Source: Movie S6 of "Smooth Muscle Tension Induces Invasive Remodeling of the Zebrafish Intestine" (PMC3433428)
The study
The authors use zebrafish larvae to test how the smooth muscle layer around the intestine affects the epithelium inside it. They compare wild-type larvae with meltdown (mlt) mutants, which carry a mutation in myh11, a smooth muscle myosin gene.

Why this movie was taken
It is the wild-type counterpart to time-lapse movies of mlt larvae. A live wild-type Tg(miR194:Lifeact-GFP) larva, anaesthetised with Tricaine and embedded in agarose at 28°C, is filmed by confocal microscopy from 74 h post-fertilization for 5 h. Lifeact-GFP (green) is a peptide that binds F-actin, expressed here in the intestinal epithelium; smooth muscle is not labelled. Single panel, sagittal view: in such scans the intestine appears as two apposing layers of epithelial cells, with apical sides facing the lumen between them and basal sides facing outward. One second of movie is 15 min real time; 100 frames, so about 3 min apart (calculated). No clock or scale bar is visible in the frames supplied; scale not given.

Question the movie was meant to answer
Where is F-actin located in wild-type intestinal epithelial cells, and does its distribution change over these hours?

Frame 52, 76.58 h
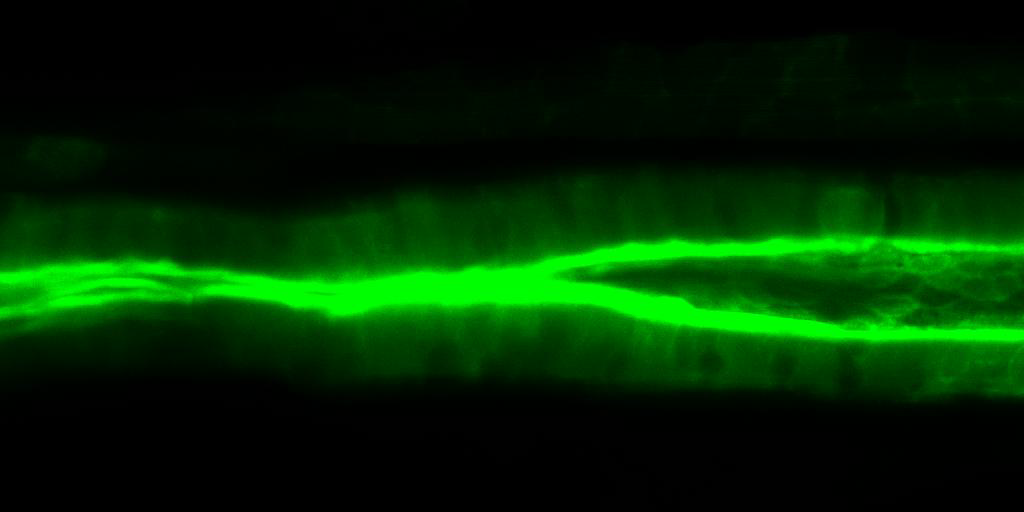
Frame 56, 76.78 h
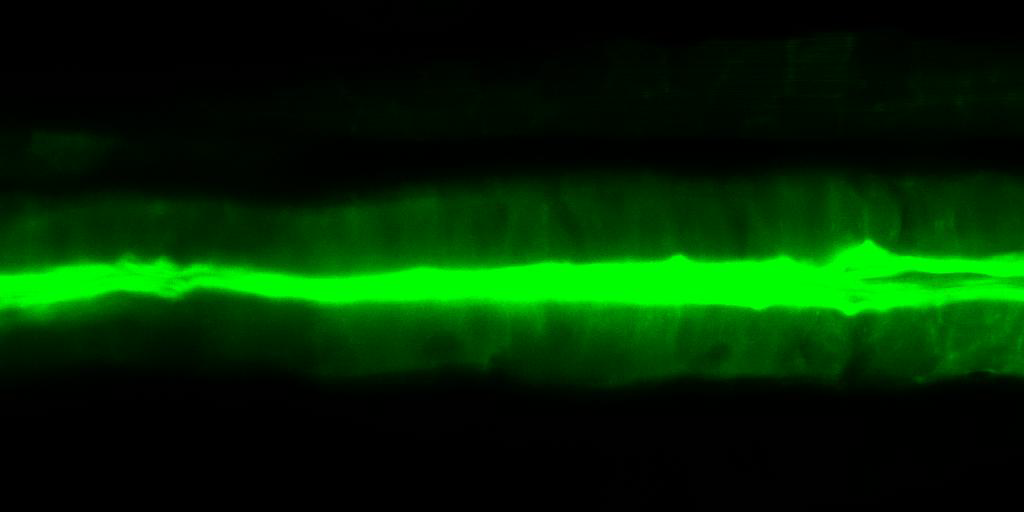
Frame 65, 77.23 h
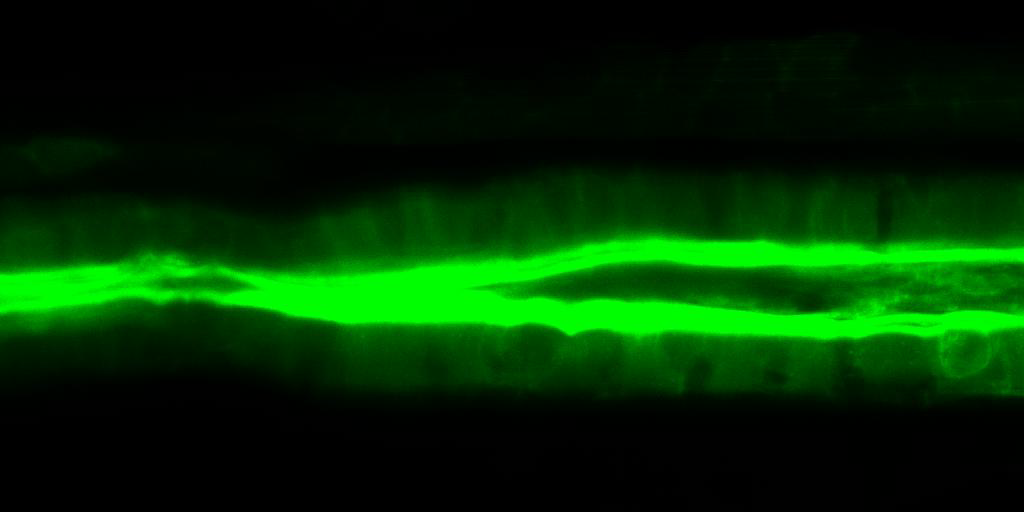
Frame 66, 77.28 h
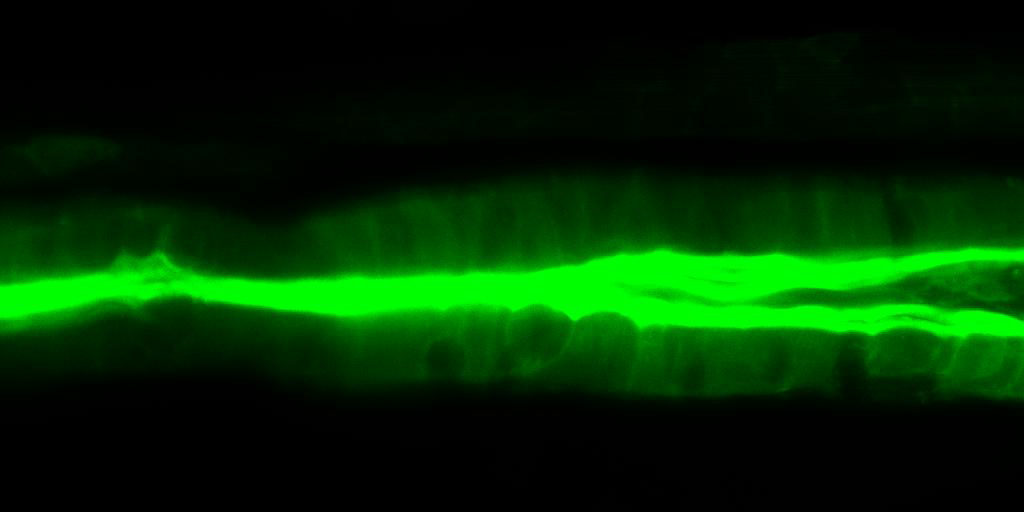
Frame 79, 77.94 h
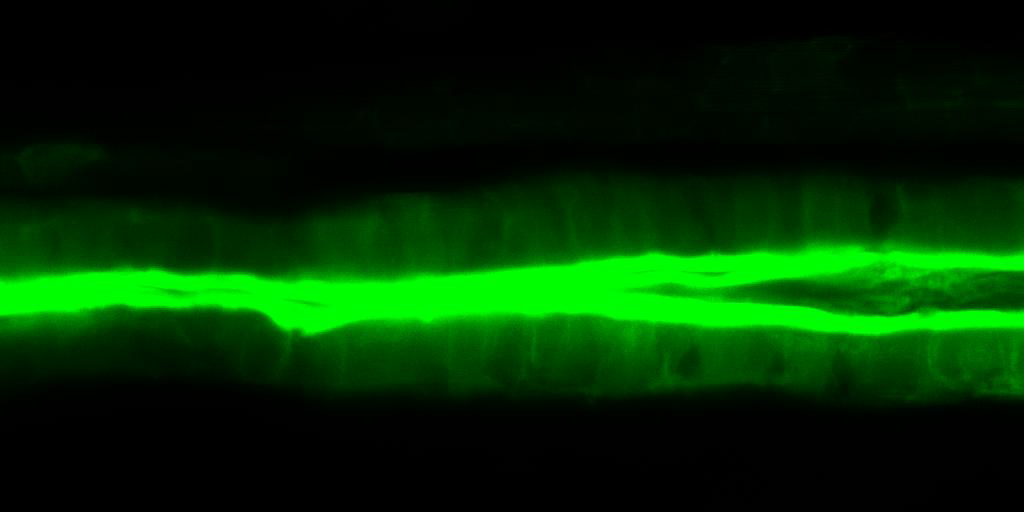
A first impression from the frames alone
The middle of the lumen stops reopening about halfway through the movie. Seen: before about 76.55 h the middle opens repeatedly (75.11, 75.97, 76.12, 76.32, 76.53 h). After it shuts at 76.58 h, no later contact-sheet frame shows the middle clearly parted, although the open end keeps opening and closing (77.23, 77.54, 78.80 h). The fork between merged and separate bands keeps stopping at roughly the same place. The notes treat each closure as reversible, so this lasting change was missed. Inference: a sustained local muscle tone may be starting, the brush borders may be sticking together, fluid may be lost, or the section may have drifted to a more grazing cut. It would be interesting because muscle activity is said to begin around this age, so epithelial loading could change from intermittent to sustained in one segment.

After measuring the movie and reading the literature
A brief gut-opening episode ends; no lasting closure shown
In one young zebrafish gut, a dark gap in the middle stretch showed in 8 of the first 51 frames, mostly in one half-hour episode of widening, and in none of the last 49, but the gut did not narrow, the inner walls still spread at times, and the saturated actin signal cannot prove lasting closure.

The tests that could settle this, a second wild-type larva, z-stacks, a muscle label, a luminal dye or a contraction blocker, cannot be run on these files. What follows concerns one larva in one plane.

At about three days the zebrafish gut is a tube of two facing epithelial walls whose Lifeact-bright brush borders touch or part around the lumen. The first reader saw the middle of the tube open several times, then stay shut from 76.58 h.

The bare count holds: a dark gap in the mid segment in 8 of 51 frames up to frame 51 and 0 of 49 after it. The picture of regular reopening followed by a switch does not. The middle was also shut through frames 2-22, and six of the eight open frames form one burst of about 36 minutes. During that burst the right end was widest. At moderate right-hand opening, early and late frames do not differ significantly (3 of 12 against 0 of 7, p=0.26, a weak test). A change-point scan picks frame 52 but with p=0.33; the fall on the right is no more significant, p=0.31. One model does favour a change, giving 0.03 for so long a closed tail.

Nor is the late closure complete. The outer apical edges swell apart in 7 late frames, with partial internal dips at 53, 65 and 76. The closed stretch lengthens rightwards, so the fork is not fixed. Saturated area nearly triples, and a grazing cut could fill the gap; neither can be excluded.

Sustained circular contraction predicts a narrower gut. The outer diameter does not fall: 189 px during the burst, 189-198 px afterwards. From frame 77 the merged band is about 44 px, roughly two walls in contact, but in frames 65-76 it is 52 px, more than two walls. Strong constriction is unlikely; mild tone is untested.

The source passages I read do not discuss this lumen, but Fig 6 and Movie S7 show wild-type guts cycling between contracted and relaxed states at 76 hpf. In S7 a segment narrows and stays narrow for the last half of the movie. Published gut movements at 4 dpf and older run at 1-2 cycles per minute, too fast for three-minute frames.

I conclude that one episode of lumen widening ended, about 60% likely as the main account. Its cause is untested, and a lasting local switch is not shown.

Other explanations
1. Sustained local muscle tone from about 76.55 h. Direct test (muscle label, blocker) cannot be run. For: the paper puts contraction onset at about 76 hpf, and p-Mlc is higher at 78 than 72 hpf; the late closed stretch is long. Against: mid outer diameter does not narrow (188.6 px in 39-51; 188.7, 197.7, 190.5, 193.9 px later), and bands spread again in 7 late frames. Growth and brightening could mask mild tone. About 10%.
2. Section drift to a more grazing cut, plus clipping, as the main cause. Direct test (z-stack) cannot be run. For: frames 65, 74 and 100 have wide bands filled with signal; the gut drifts in y; background above it dims while the gut brightens. A gain of 1.5-1.75 shrinks the <160 gap of open frames to 0-2.4 px in most of them. Against: a gain of 1.4 keeps an interior dip in every column at x=480-544 in all 8 frames tested and at x=416-480 in 5 of 8, so a modest brightening alone does not erase a large gap. About 20% as main cause; likely a contributor.
3. Brush borders stuck together. For: long contact. Against: dips return in parts of the segment at frames 53, 65 and 76. About 3%.
4. Loss of luminal fluid as a lasting event. For: the right end is also smaller later. Against: its fall is not significant. No dye, not separable from the leading reading. About 2%. The remaining 5% is unassigned.

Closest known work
Nearest: PMC3433428 (the source; passages and figures opened): wild type at 76 hpf cycles between contracted and relaxed diameters. Same: reversible changes of gut calibre at this age. Left as new: only that one Lifeact larva shows 49 consecutive frames without a dark gap in one segment, not shown to differ from chance.
PMC8821699 (opened in passages): regular weak gut movement in larvae of 4 dpf and older, about 1.1-1.7 cycles/min, with or without bolus; local muscle stimulation closes the lumen. Differs: older larvae, fast sampling. If such motion existed at 74-79 h, 3-min frames would undersample it (inference).
PMC4892660 (opened in passages): myh11 alleles and transit; no matching lumen observation there.
PMC3919438: tried, not in the open collection.
PMC9828320 and PMC11458798: abstract openings only.

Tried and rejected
A dip test at grey 215 gave near 1.0 in almost all frames because it counted band rims; discarded and replaced by a rim-excluding test that finds the visible open frames. A faint blob above the gut was too noisy a focus reference. The rotation test (23% of rotations end in 49 closed frames) only restates clustering. Right-gap change as proof of a whole-lumen decline: not significant, p=0.31. Eight literature searches gave no closer match in the open set.

